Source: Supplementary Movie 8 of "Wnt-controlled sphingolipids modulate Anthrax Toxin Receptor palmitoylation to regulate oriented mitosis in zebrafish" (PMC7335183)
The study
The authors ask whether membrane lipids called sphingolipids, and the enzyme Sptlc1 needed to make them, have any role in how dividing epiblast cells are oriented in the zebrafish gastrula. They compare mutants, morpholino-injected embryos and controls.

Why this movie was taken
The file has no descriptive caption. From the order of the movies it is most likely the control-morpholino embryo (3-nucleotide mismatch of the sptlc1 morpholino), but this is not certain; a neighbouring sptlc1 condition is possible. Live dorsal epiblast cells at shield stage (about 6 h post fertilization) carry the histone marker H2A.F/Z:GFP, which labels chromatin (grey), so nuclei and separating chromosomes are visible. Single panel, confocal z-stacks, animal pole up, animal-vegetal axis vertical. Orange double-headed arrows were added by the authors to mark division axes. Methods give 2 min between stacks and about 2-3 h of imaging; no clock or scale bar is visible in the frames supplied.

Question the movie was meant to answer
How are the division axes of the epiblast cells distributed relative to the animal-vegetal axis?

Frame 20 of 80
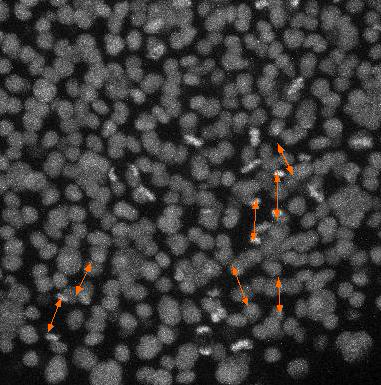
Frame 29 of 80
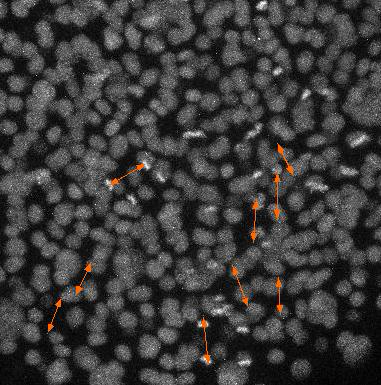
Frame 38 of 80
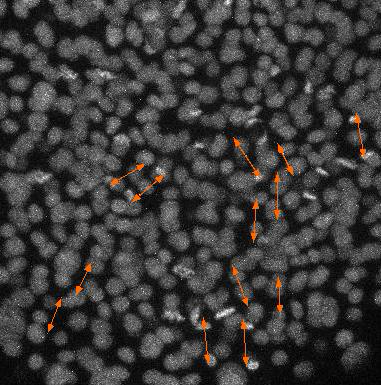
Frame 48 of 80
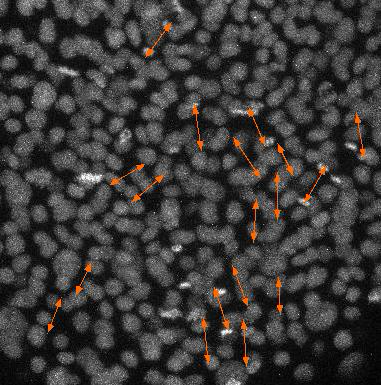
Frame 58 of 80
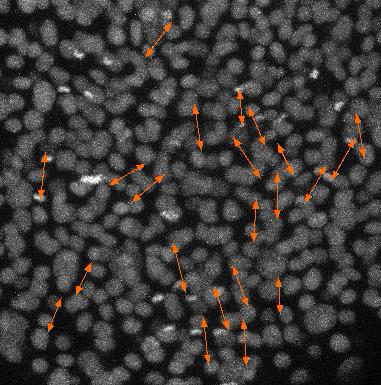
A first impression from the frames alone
The most off-axis divisions come as neighbouring, nearly parallel pairs rather than as scattered single errors. Frames: the two marked exceptions are adjacent, tilt the same way and separate within roughly 10-15 min of each other. The unmarked ~50 degree division seems to show the same pattern. Beside its more vegetal daughter, a new plate stands steeply at about frames 34-37, tips, and splits with the same tilt, later marked at ~41 degrees. In the first pair, the second cell's plate swung through the aligned position and stopped nearly parallel to its neighbour, which was already in anaphase. Inference: a dividing cell may impose its axis on the next one, through the push of elongation, changed cell shape, junctional tension, or shared lineage. This would make misalignment a local contagious state rather than random noise. Note 7 weakened the shared-cue idea because a later neighbour tilted the other way, but that cell divided long after the pair. The cue could last only while a neighbour is in mitosis. Chance remains possible with two pairs.

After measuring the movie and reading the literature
Parallel neighbouring divisions in one embryo; contagion unproven
In one of four zebrafish recordings, cells dividing near each other split in more similar directions than expected, whether or not they were misaligned, but the two odd pairs are too few, and one has the wrong order of events, to show that one dividing cell tilts the next.

What is missing comes first: there are no membranes, depth, lineage or perturbations, so no cause could be tested, and replication in the other recordings is not clear.

Dorsal epiblast cells of the zebrafish gastrula mostly divide along the animal-vegetal axis. The first reader saw that badly aligned divisions came as neighbouring, parallel pairs and proposed that one mitosis tilts the next.

Both pairs exist. Left of centre, two cells split at +59 and +50 degrees, anaphases 5-6 frames apart. At upper right, a division at -51 is followed by a neighbour at -33 to -41. But the second pair's anaphases are about 24 frames apart, nominally 48 minutes, not 10-15.

Order matters. In the left pair the second plate swung through alignment and reached about +25 degrees at frames 16-17, while its neighbour was still in metaphase with a nearly transverse axis. That neighbour separated from frame 18 and only then turned from about 90 to 66 degrees. In 1 of 2 pairs, therefore, a neighbour in anaphase cannot have imposed the tilt. In the other, the order is compatible.

Movie 5 proved to be this same recording, shifted 35 pixels, and Movie 9 overlaps Movie 7, so six files give four recordings. Movie 5 serves as a second annotation, agreeing within about 3 degrees for 31 divisions.

In this embryo, 23 close pairs among 40 divisions are more parallel than the general bias predicts (0.86 against 0.37, p<0.001), also after removing a smooth positional trend. Well-aligned cells show it as well, and off-axis parallel pairs are not enriched (2 against 0.94, p=0.23). After field removal it is clear in 1 of 4 recordings. Movie 10's neighbours at any time are no more parallel than chance, and the sptlc1-deficient recording loses the effect, which counts against a general local field.

Nearby divisions close in time are more parallel than those far apart in time (p=0.034 here, 0.011 pooled), but this depends on the window and falls to p=0.23 here without the two pairs that prompted the idea. The test detects planted copying in only 22-67% of simulations, so moderate coupling remains possible.

The best reading, about even odds, is a local orienting field in this embryo with chance supplying the conspicuous pairs. The paper, in the parts I read and in Fig 4, pools single angles. Neighbour geometry orienting divisions is known in mouse skin. Several control embryos tracked in 3D with membranes would decide it.

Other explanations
Contagion (a dividing cell imposes its axis on the next), about 10%. For: near-time pairs exceed far-time pairs (this embryo p=0.034; Movies 6+10 p=0.019; four recordings p=0.011, 51 near-time pairs); pair 2's second plate turned (f33-43) after its neighbour had divided. Against: pair 1's order (1 of 2 pairs contradicts it); pair 2's 24-frame gap; window dependence (this embryo p<0.001 to 0.29 over nine windows, 35 px never significant; Movies 6+10 0.019 to 0.29; sptlc1-deficient never below 0.086), uncorrected for multiple windows; leave-one-out p 0.007-0.073; p=0.23 in this embryo without the two claimed pairs. Power is limited: planted copying was found in 22% (half of divisions copy) and 67% (80% copy) of simulations, false positives 2%, so moderate coupling is not excluded.

Chance plus overall bias, about 35%: explains the off-axis pairs by themselves (2 vs 0.94, p=0.23) and fits the absence of clear replication; does not easily explain the general concordance in this embryo.

Sister or cousin lineage: untested; the movie starts after the previous division.

Artefact, about 5%: chromatin separates along the same axes without arrows, a second annotation agrees within about 3 deg (probably the same laboratory, so not blind), and no duplicated frames were found. Selective marking is possible, since each version leaves divisions unmarked; tilt out of plane cannot be checked.

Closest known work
PMC5431842 (opened, passages), the nearest: in mouse embryonic skin divisions align with the long axis of neighbouring interphase cells, depending on Celsr1/Fz6. Same: neighbour-related local division axis. Differs: interphase rather than mitotic neighbours, fixed-axis comparison, other tissue. What is left as new is only a space-and-time concordance of division axes in one epiblast recording.
PMC11165716 (not opened, abstract): stress anisotropy can reorient Drosophila divisions in metaphase; no neighbour-to-neighbour passing in the abstract.
PMC6302072 (not opened, abstract): actomyosin cables orient boundary divisions together; compartment boundary in fly.
PMC6959978 (not opened, abstract): axis correction in telophase, resembling pair 1's first cell turning while separating; different tissue and plane.
PMC7335183 (source, opened in passages): single-spindle alignment and rotation, no neighbour statistics found.

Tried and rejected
Contagion specific to off-axis cells (2 vs 0.94 pairs, p=0.23; aligned cells equally concordant). Movie 5 as an independent repeat (same recording). Static field alone (residual concordance remains in this embryo). Frame duplication (none). Replication in Movies 6 and 10: only 4 and 5 close pairs, so neither supports nor excludes. Technical faults: one main-movie arrow onset was wrong (f74) and set to f30; several Movie 10 onsets (f81) are unreliable; the regional left/right tilt printed at the end of a check used the wrong recording (variable overwritten) and is not used, so the tilt patches rest on inspection of a check. Quadratic field removal was run only for this embryo. The last literature search, on adjacent mitoses, was refused (call limit), so absence from print is not established.

